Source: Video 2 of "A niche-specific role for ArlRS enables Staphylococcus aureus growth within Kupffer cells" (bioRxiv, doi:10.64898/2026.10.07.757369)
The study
The authors infect mice intravenously with S. aureus, image the liver of living, anaesthetised animals by spinning-disk intravital microscopy, and ask how bacteria and Kupffer cells (macrophages resident in the liver sinusoids) interact and which bacterial sensing systems matter.

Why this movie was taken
It tests the part played by Kupffer cells early in infection. The mice are Clec4f-Cre-TdTomato+/-/iDTR+/-, in which diphtheria toxin is used to deplete Kupffer cells; controls receive saline. Two clips play one after the other: saline first, diphtheria toxin second. Red: Kupffer cell label TIM-4 PE. Blue: Kupffer cell label CRIg AF647. Green: S. aureus MW2 wild type expressing GFP. The mouse line also carries TdTomato; the legend does not say whether it adds to the red. Imaged at 10× over about 20 min; 5×10^7 CFU are injected intravenously at 2 min. A scale bar is at lower left; its value and the small clock at top right are hard to read.

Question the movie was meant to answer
What happens to bacteria in the liver after injection, and does it differ between saline- and toxin-treated mice?

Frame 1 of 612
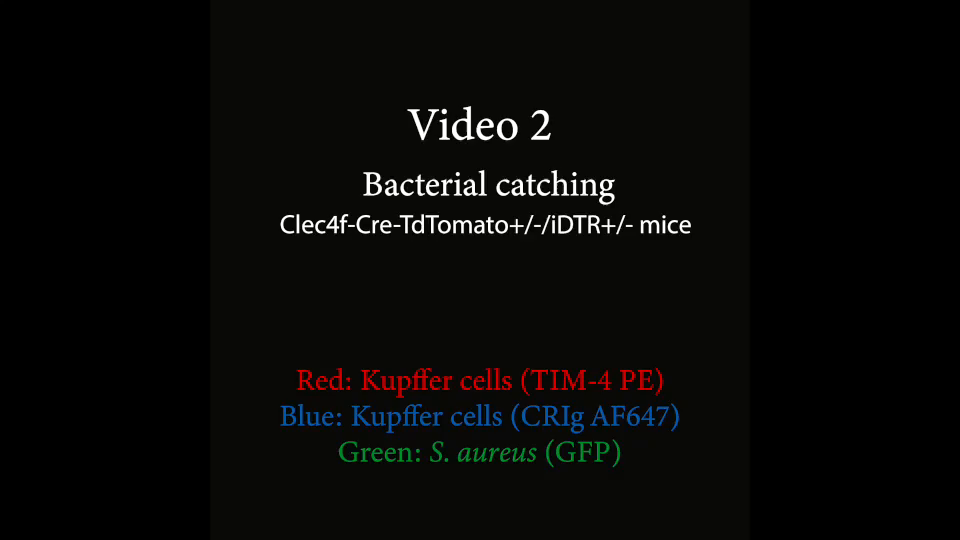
Kupffer cells are macrophages that live inside the liver sinusoids, anchored to the endothelium with their bodies and processes exposed to slow-moving portal and arterial blood. That position lets them pull particles out of the flow. Two of their surface receptors serve as labels here: TIM-4, which binds phosphatidylserine on dying cells, and CRIg, a complement receptor for C3b and iC3b. In earlier mouse work, CRIg also bound lipoteichoic acid of *S. aureus* directly, allowing capture under shear, so one label marks a candidate catching receptor, and the antibody could in principle affect its function.

The experiment asks whether bacterial arrest in the liver depends on these cells. Clec4f-driven Cre should switch on the diphtheria toxin receptor in Kupffer cells, so that toxin blocks their protein synthesis and kills them, while saline leaves them in place. If they are the main catchers, GFP-expressing bacteria should stop on labelled cells after saline and stay fewer, or lodge elsewhere, after toxin. Endothelium, neutrophils or platelets might hold some bacteria instead.

This frame is a title card naming the mice and labels, with no tissue yet, so neither the Kupffer cell network nor any bacteria can be assessed. Its heading, "Bacterial catching", states the process under test, not evidence for it.

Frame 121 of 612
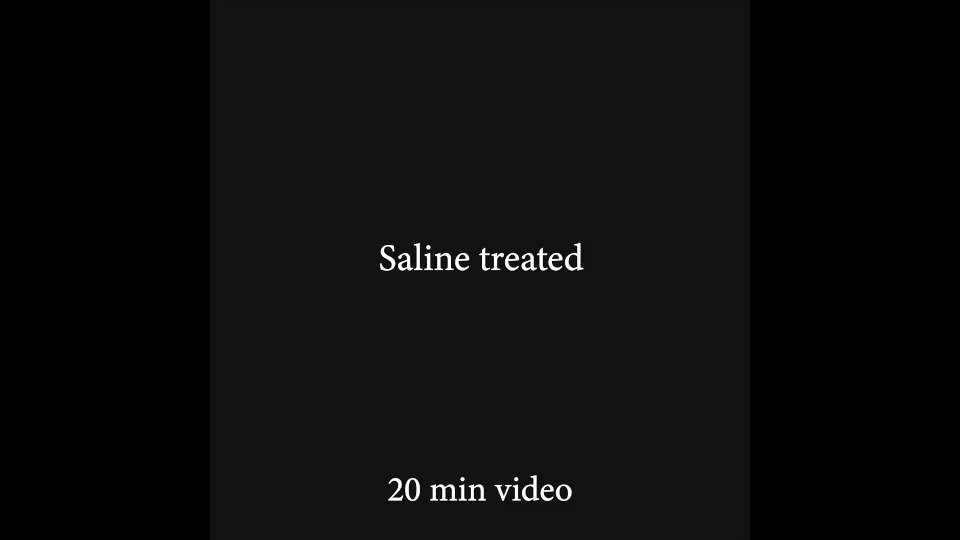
The saline-treated mouse comes first, and its Kupffer cells should still be in the sinusoids: they can carry the diphtheria toxin receptor, but without toxin nothing triggers their death. This makes it the reference for how an intact macrophage population handles bacteria in the blood. The card gives only the treatment and a 20 min duration, so no cells or bacteria are visible yet and nothing can be concluded about capture.

The timescale will help in reading the clip. With injection at 2 min, about 18 min of infection remain, less than one doubling for *S. aureus* even in rich culture (roughly 25 to 30 min). Any large rise in GFP should therefore mainly reflect bacteria arriving and being held, not growing. Bound and engulfed bacteria will probably be hard to tell apart at 10×.

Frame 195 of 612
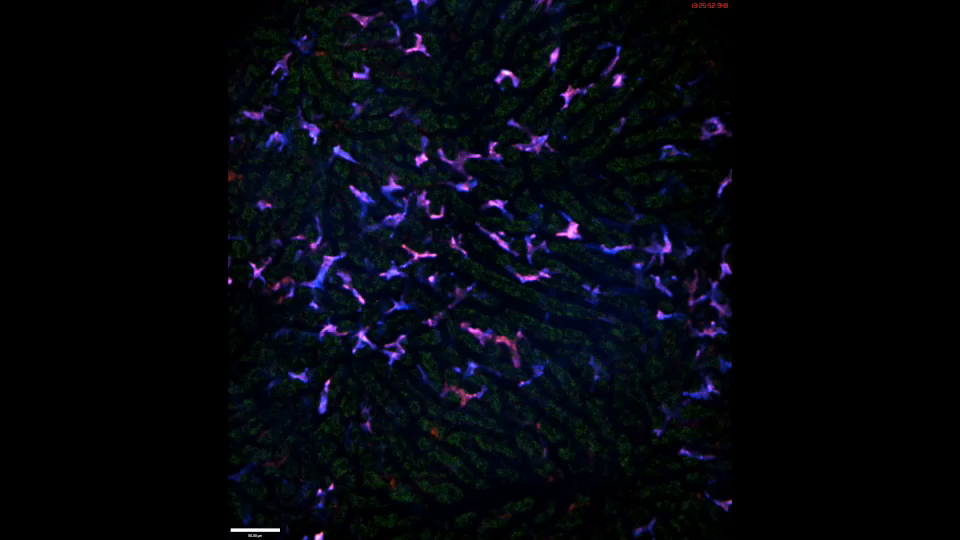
In the saline-treated liver the Kupffer cell network is intact: many branched cells stretch along and across the sinusoids, which run as dark channels between the hepatocyte plates. Their spread arms place a large receptor-bearing surface in the bloodstream. Most cells carry both TIM-4 and CRIg signal in varying proportions. A few are dominated by the TIM-4 channel, perhaps because they display less CRIg or because TdTomato contributes.

The cells are unevenly spaced, crowded in some regions and sparse in others. In other mouse work Kupffer cells concentrate near portal tracts, where blood enters the lobule, so zonation may explain this, although portal and central vessels cannot be identified securely here.

No distinct GFP-bright bacteria are evident on these cells or in the channels. The faint, grainy signal in the plates is probably hepatocyte autofluorescence, so this looks like the baseline before bacteria arrive.

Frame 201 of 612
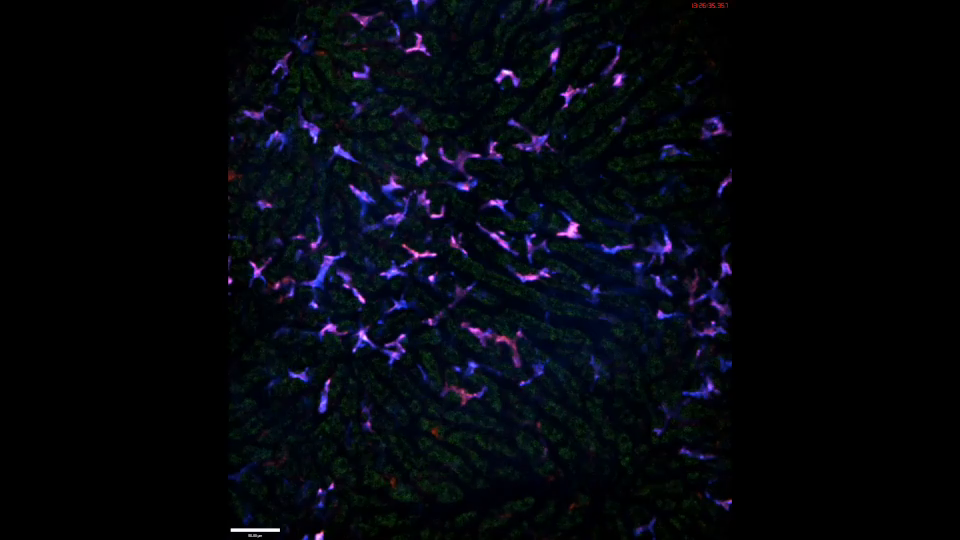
The saline-treated liver holds steady over about 42 s by the clock. The Kupffer cells keep their positions and branched outlines, as expected of macrophages anchored in the sinusoids rather than patrolling, and no distinct GFP-bright bacteria have appeared on them or in the channels. Slight shifts in sharpness affect neighbouring cells together, so they probably reflect breathing or focus rather than arms moving. The grainy signal stays within the hepatocyte plates, which supports reading it as autofluorescence.

The clock advances about 21 s between distinct images. In other mouse work, sinusoidal blood moves at roughly 100 µm/s or more, so a free bacterium could cross this field between images. The movie will therefore mostly register bacteria that have stopped; their absence here fits a pre-injection baseline but cannot by itself exclude a few passing through. A GFP spot that persists at one place from image to image would be good evidence of arrest.

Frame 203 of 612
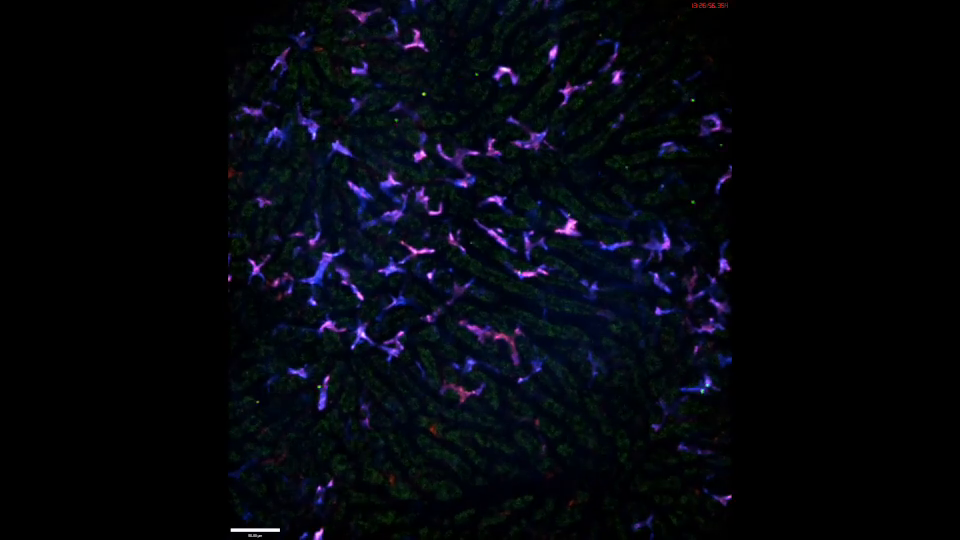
*S. aureus* has now reached the saline-treated liver. About a dozen compact GFP-bright spots, absent 21 s earlier by the clock, are scattered across the field. Blood recirculates in a mouse within several seconds, so an intravenous dose can plausibly reach the sinusoids this fast, and growth cannot explain it.

Some bacteria already coincide with Kupffer cells, including at least two spots on one CRIg-rich cell and others at the edges or tips of cells. Others lie away from any labelled cell. These may still be travelling, or be held by endothelium, platelets or Kupffer cell arms outside the focal plane. The spots are round rather than streaked, which hints at slowed or stopped bacteria, but one image cannot prove arrest; their persistence in the next will be the test.

The Kupffer cells keep their shapes and share only a small common shift, so any catching so far needs no migration or visible reshaping: bacteria come to them in the blood.

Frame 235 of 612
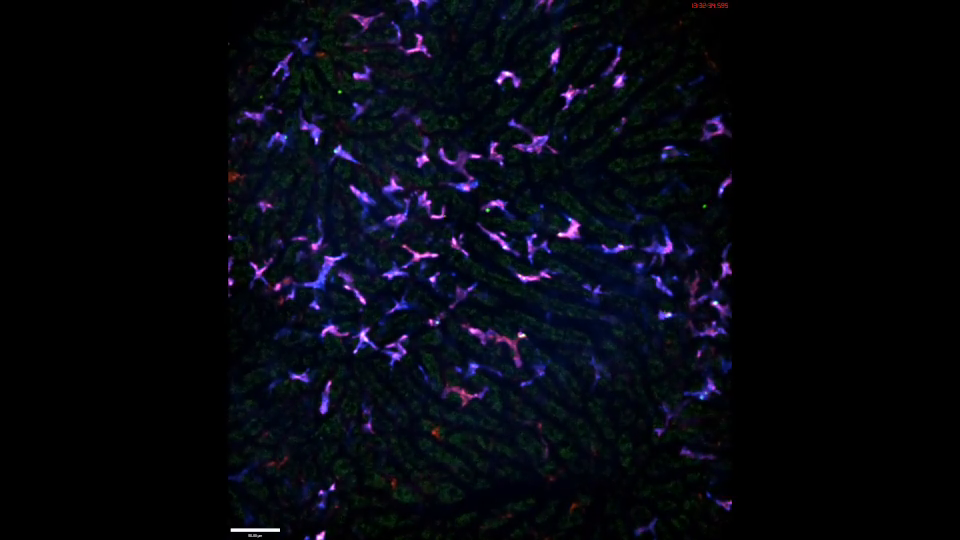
Kupffer cells in the saline-treated liver are now arresting *S. aureus* from the blood, and the catch is building up. Of the dozen or so first GFP spots, most lie away from label and are gone in the next image 21 s later, as expected of bacteria still in flow. Others stay put on labelled cells, and new ones keep joining them, so that after about 5.6 min roughly two dozen sites hold GFP, nearly all on Kupffer cells. One at the arm tip of a TIM-4-rich cell persists for more than 5 min, which meets the test for arrest.

Several spots first appear GFP-only at a cell's edge, then overlap rising CRIg and TIM-4 signal within one to a few minutes while staying bright in the GFP channel. The macrophage is probably wrapping membrane around the bacterium, perhaps with receptors gathering there, though focus or shifts between channels could contribute, and engulfment is unproven at 10×.

At least two spots persist away from any labelled cell, so endothelium, platelets, neutrophils or out-of-plane Kupffer cells may hold a minority. The macrophages stay in place throughout, so this is filtering from fixed positions.

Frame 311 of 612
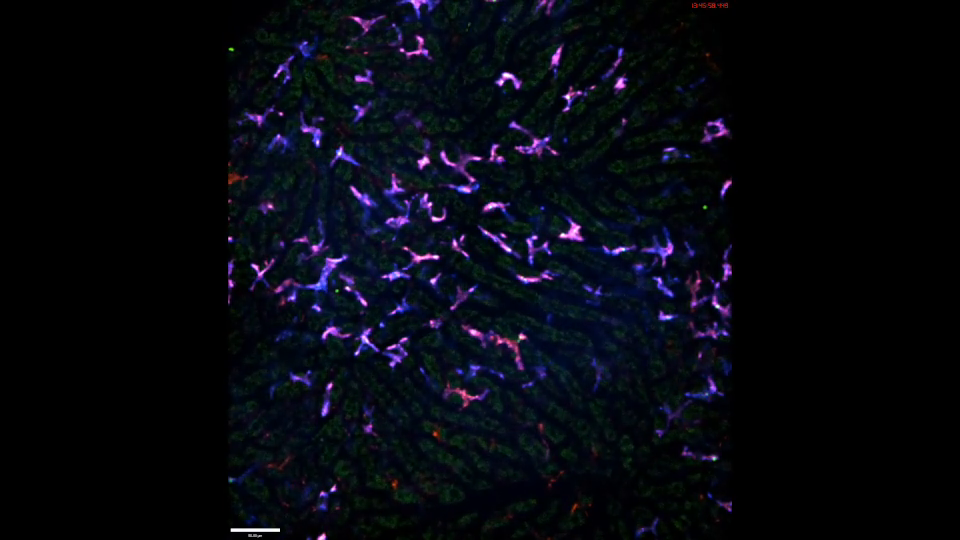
The saline-treated Kupffer cells go on accumulating *S. aureus* over these 13.4 min by the clock. At least ten more bright arrivals stop and hold, more of them in the first half, and most earlier catches remain as compact GFP-channel spots on the same cells. On one arched cell, a GFP-only spot at the edge comes to overlap the TIM-4 and CRIg signal within about 4 to 6 min, then shifts inward until it lies within the cell's outline, still distinct. This sequence fits engulfment. It does not show killing, and because the labels also brighten and bleed into the GFP channel, modest dimming would be hard to see.

A minority of bacteria on cells do fade or vanish, including those on one CRIg-rich cell, so quenching, killing, release and focal drift all remain possible. One off-cell spot held for over 14 min leaves between two images while still bright, which suggests detachment; another stays bright throughout.

Bacteria seen for only one image become much rarer than in the first minutes, as expected if the blood is being cleared. Another bacterium lodges just beside a Kupffer cell and remains GFP-only for over 4 min, so arrest need not lead promptly to overlap. The macrophages stay anchored with little reshaping.

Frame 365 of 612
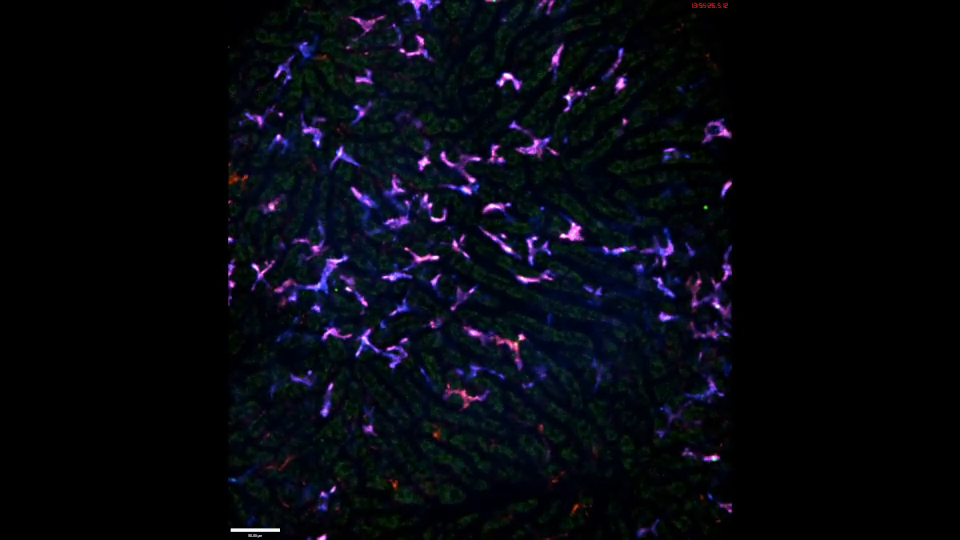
The saline-treated liver is now mostly holding *S. aureus* it has already caught, with few lasting new captures over these 9.5 min by the clock. The number of Kupffer cell sites with GFP-channel spots stays nearly level. One late arrival shows uptake-like behaviour clearly: a bacterium beside the arm of a TIM-4-rich cell is GFP-only for a few minutes, then shifts onto the arm and is overlapped by label without losing most of its GFP-channel signal. On the arched cell, by contrast, the spot spreads out and blends into the brightening cell, which could be quenching, breakdown or simply masking. A brief GFP spot on another cell does not last, and one streak seen only once was probably a bacterium still moving in blood.

The two off-cell bacteria diverge: one stays bright, while the one near a large Kupffer cell dims by about a third in place. Modest GFP loss is therefore not limited to label overlap; an unlabelled phagocyte, extracellular damage or focal drift may be responsible.

About 28 min have now passed since bacteria appeared, close to one fast doubling, yet GFP spots have not multiplied. The Kupffer network stays intact and anchored.

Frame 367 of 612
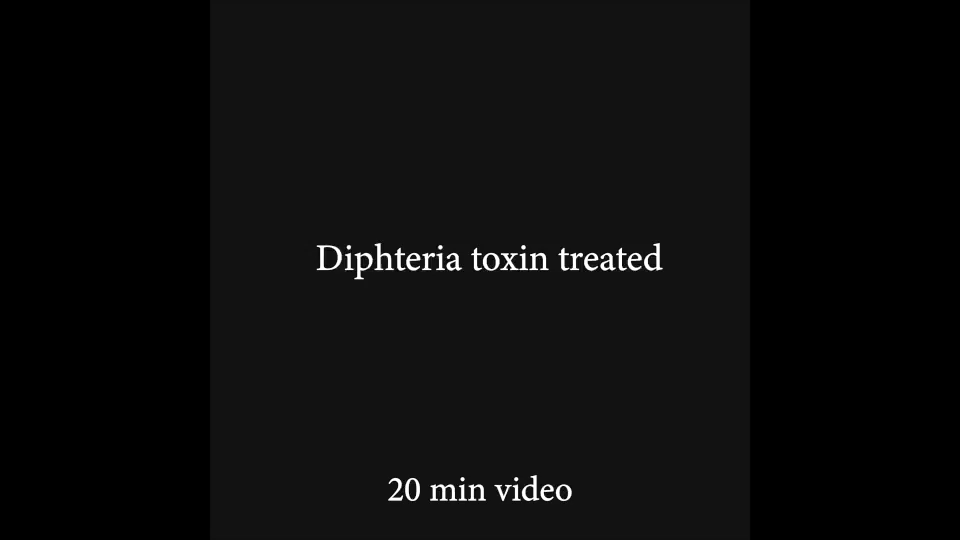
The movie now turns to a different animal, one given diphtheria toxin to remove its Kupffer cells. The card shows no tissue, so neither depletion nor bacterial behaviour can be judged yet. Toxin that enters through the transgenic receptor inactivates elongation factor 2, stopping protein synthesis and killing the cell. Mouse cells without that receptor are largely resistant.

If depletion worked, both TIM-4 and CRIg signal should be lost from the sinusoids. If Kupffer cells do most of the catching, few bacteria should then arrest, while more pass through in the blood. Persistent off-cell GFP spots would instead point to other catchers. In earlier mouse work, Kupffer cell death activated endothelium and stellate cells and recruited monocytes, so any difference may not reflect missing macrophages alone.

The card again says 20 min, but the saline clip spanned about 30 min by its clock, so the clips should be compared at matched times after bacteria appear.

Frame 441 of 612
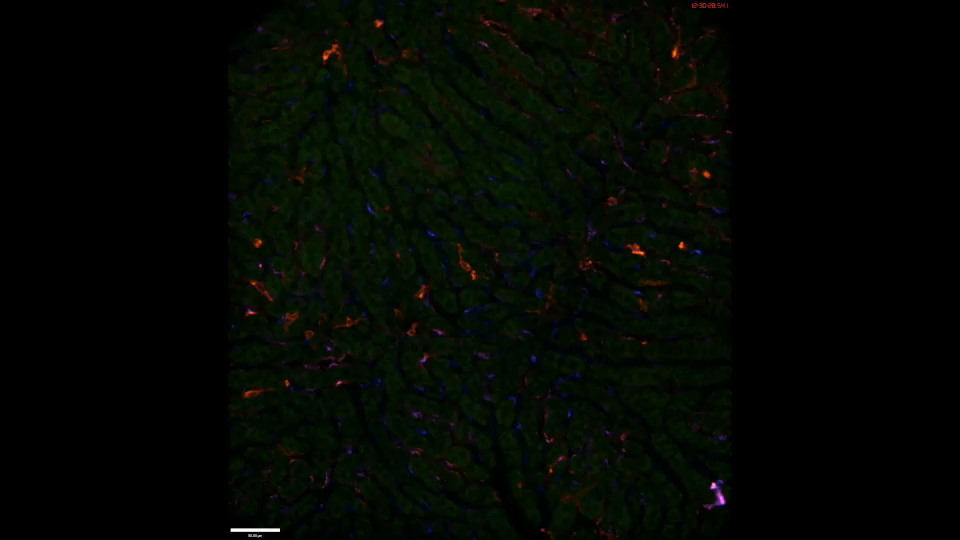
In the toxin-treated liver the Kupffer cell network looks severely reduced, as expected if toxin killed most of these macrophages. Large branched cells carrying both labels, common after saline, are now rare; one bright example remains near the field edge. Elsewhere TIM-4 and CRIg signal is mostly in small, thin or compact pieces, often separate from each other. These may be cell remnants, shrunken survivors or antibody held by endothelium or other phagocytes. So my expectation that both labels would be lost was too simple: depletion seems substantial but incomplete, although different display settings could exaggerate it.

Some compact cells in the TIM-4 channel also carry signal in the GFP channel across their bodies. Autofluorescent dying cells or TdTomato spillover probably explain this better than bacteria, which appeared as discrete spots after saline. No clear bacterial spots are evident, consistent with a pre-injection baseline. Hepatocyte plates and open sinusoids remain orderly, so blood still has a route through the tissue.

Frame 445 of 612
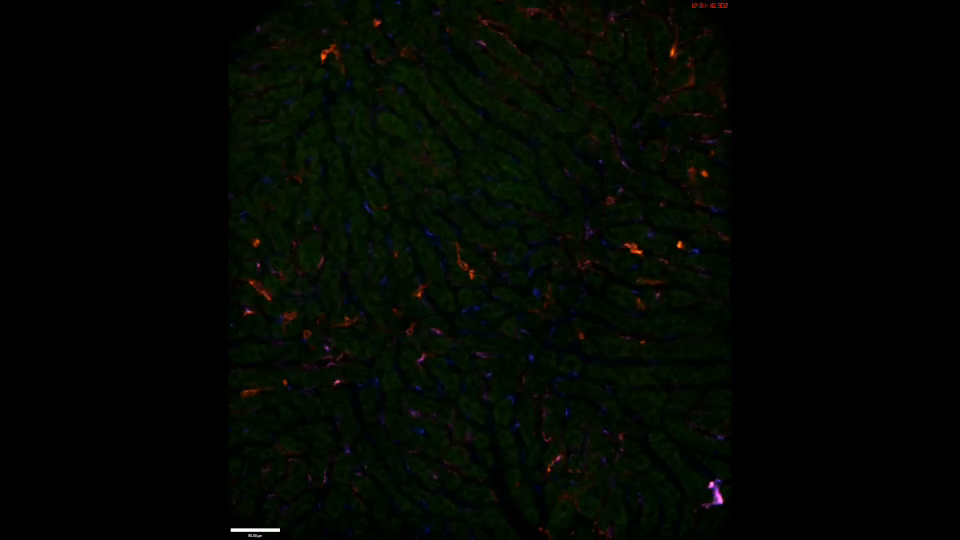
The toxin-treated liver holds steady over about 42 s by the clock, and no discrete GFP-bright bacteria have lodged, so this still fits the pre-injection baseline. The small TIM-4 and CRIg pieces keep their positions relative to the hepatocyte plates, apart from a slight drift shared by the whole tissue. They are therefore attached in or along the sinusoids, not debris being carried by blood. That suits shrunken survivors, adherent remnants or label held by endothelium, but does not separate these.

The compact cells with mixed TIM-4 and GFP-channel signal are also unchanged in place and shape. Because that signal persists without any visible arrival of bacteria, autofluorescence or TdTomato spillover remains the likelier source. It sets a background to subtract: only new, compact GFP spots should count as bacteria later. The large double-labelled cell near the field edge remains a possible surviving catcher.

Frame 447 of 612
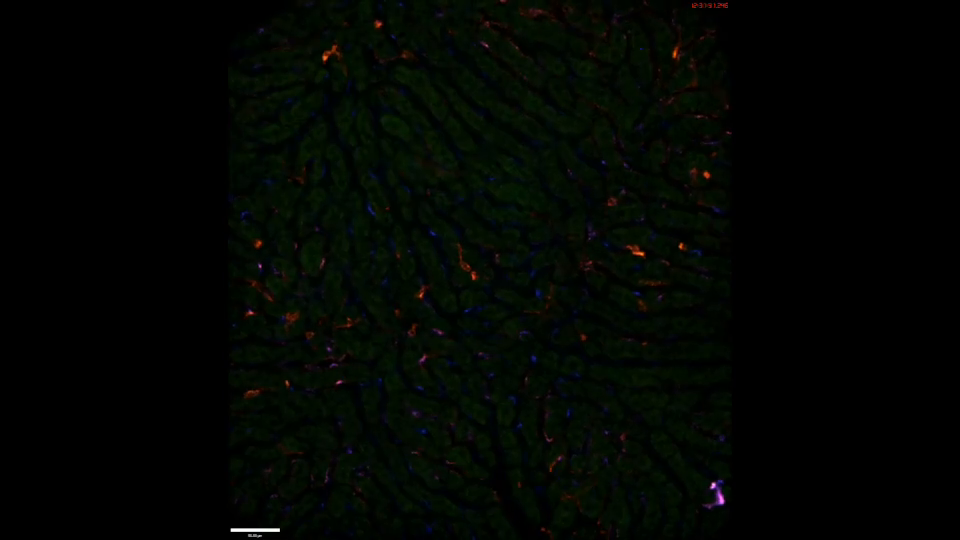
The toxin-treated liver still shows no arrested *S. aureus* after what is probably one more imaging step of about 21 s. No new compact GFP spot stands out in the sinusoids, on the label fragments or on the large double-labelled cell near the field edge. This still fits the pre-injection baseline, so it says nothing yet about weaker capture, and fast-moving bacteria could be missed.

Hepatocyte borders and sinusoids look crisper, while some TIM-4 and CRIg pieces fade and others sharpen across the field. Breathing or a small change of depth explains this better than cells dying or moving within seconds. The remnants evidently sit at different depths, so counts from one plane are only approximate. The brightest pieces keep their places among the hepatocyte plates, supporting attachment rather than flow. The sinusoids remain open channels, so blood-borne bacteria should still have access once they arrive.

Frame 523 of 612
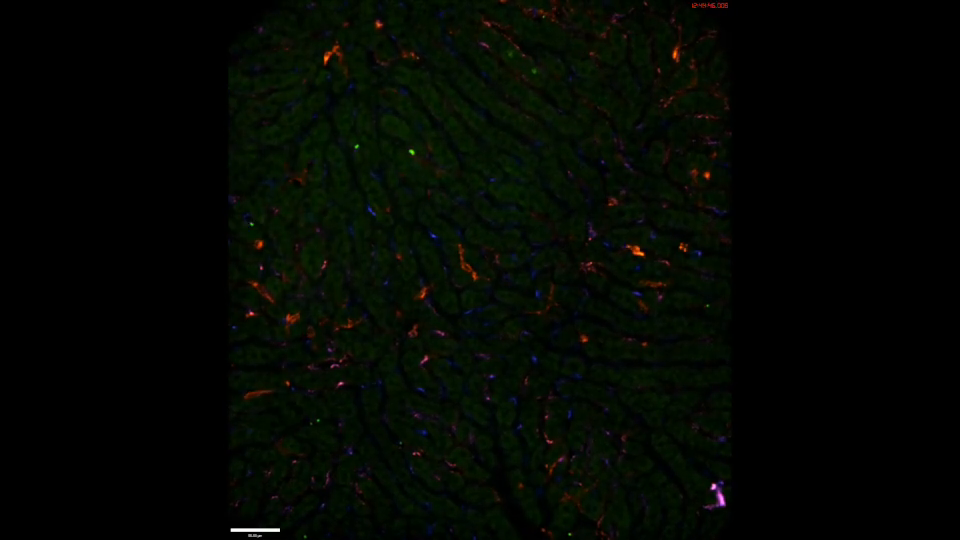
*S. aureus* has reached the toxin-treated liver, but few bacteria stop, and nearly all that do are away from labelled Kupffer cells. GFP spots appear within about 1 min by the clock. Over this 13 min, only about nine sites gain GFP that then holds for several minutes, against more than thirty at the same time after bacteria appeared in the saline mouse. Lasting spots are as bright as off-cell ones after saline, so dim bacteria do not explain the shortfall. Losing most Kupffer cells therefore greatly reduces arrest in this field without abolishing it.

One bright spot lodges in a sinusoid and holds for 9 min, a neighbour for nearly 7 min, and two others sit close together elsewhere. Endothelium, platelets, neutrophils or unlabelled macrophages may hold them. Some holds are weak: one bacterium shifts and vanishes after about 7 min. Another sits on a small fragment carrying both labels for about as long, then is lost. The large double-labelled cell shows no clear catch.

GFP spots seen in only one image, some elongated along a sinusoid, keep appearing throughout, whereas they thinned out within about 5 min after saline. Bacteria probably stay in the blood longer here, as expected if the main filter is missing. GFP does not expand at the lasting sites, so local outgrowth is not evident.

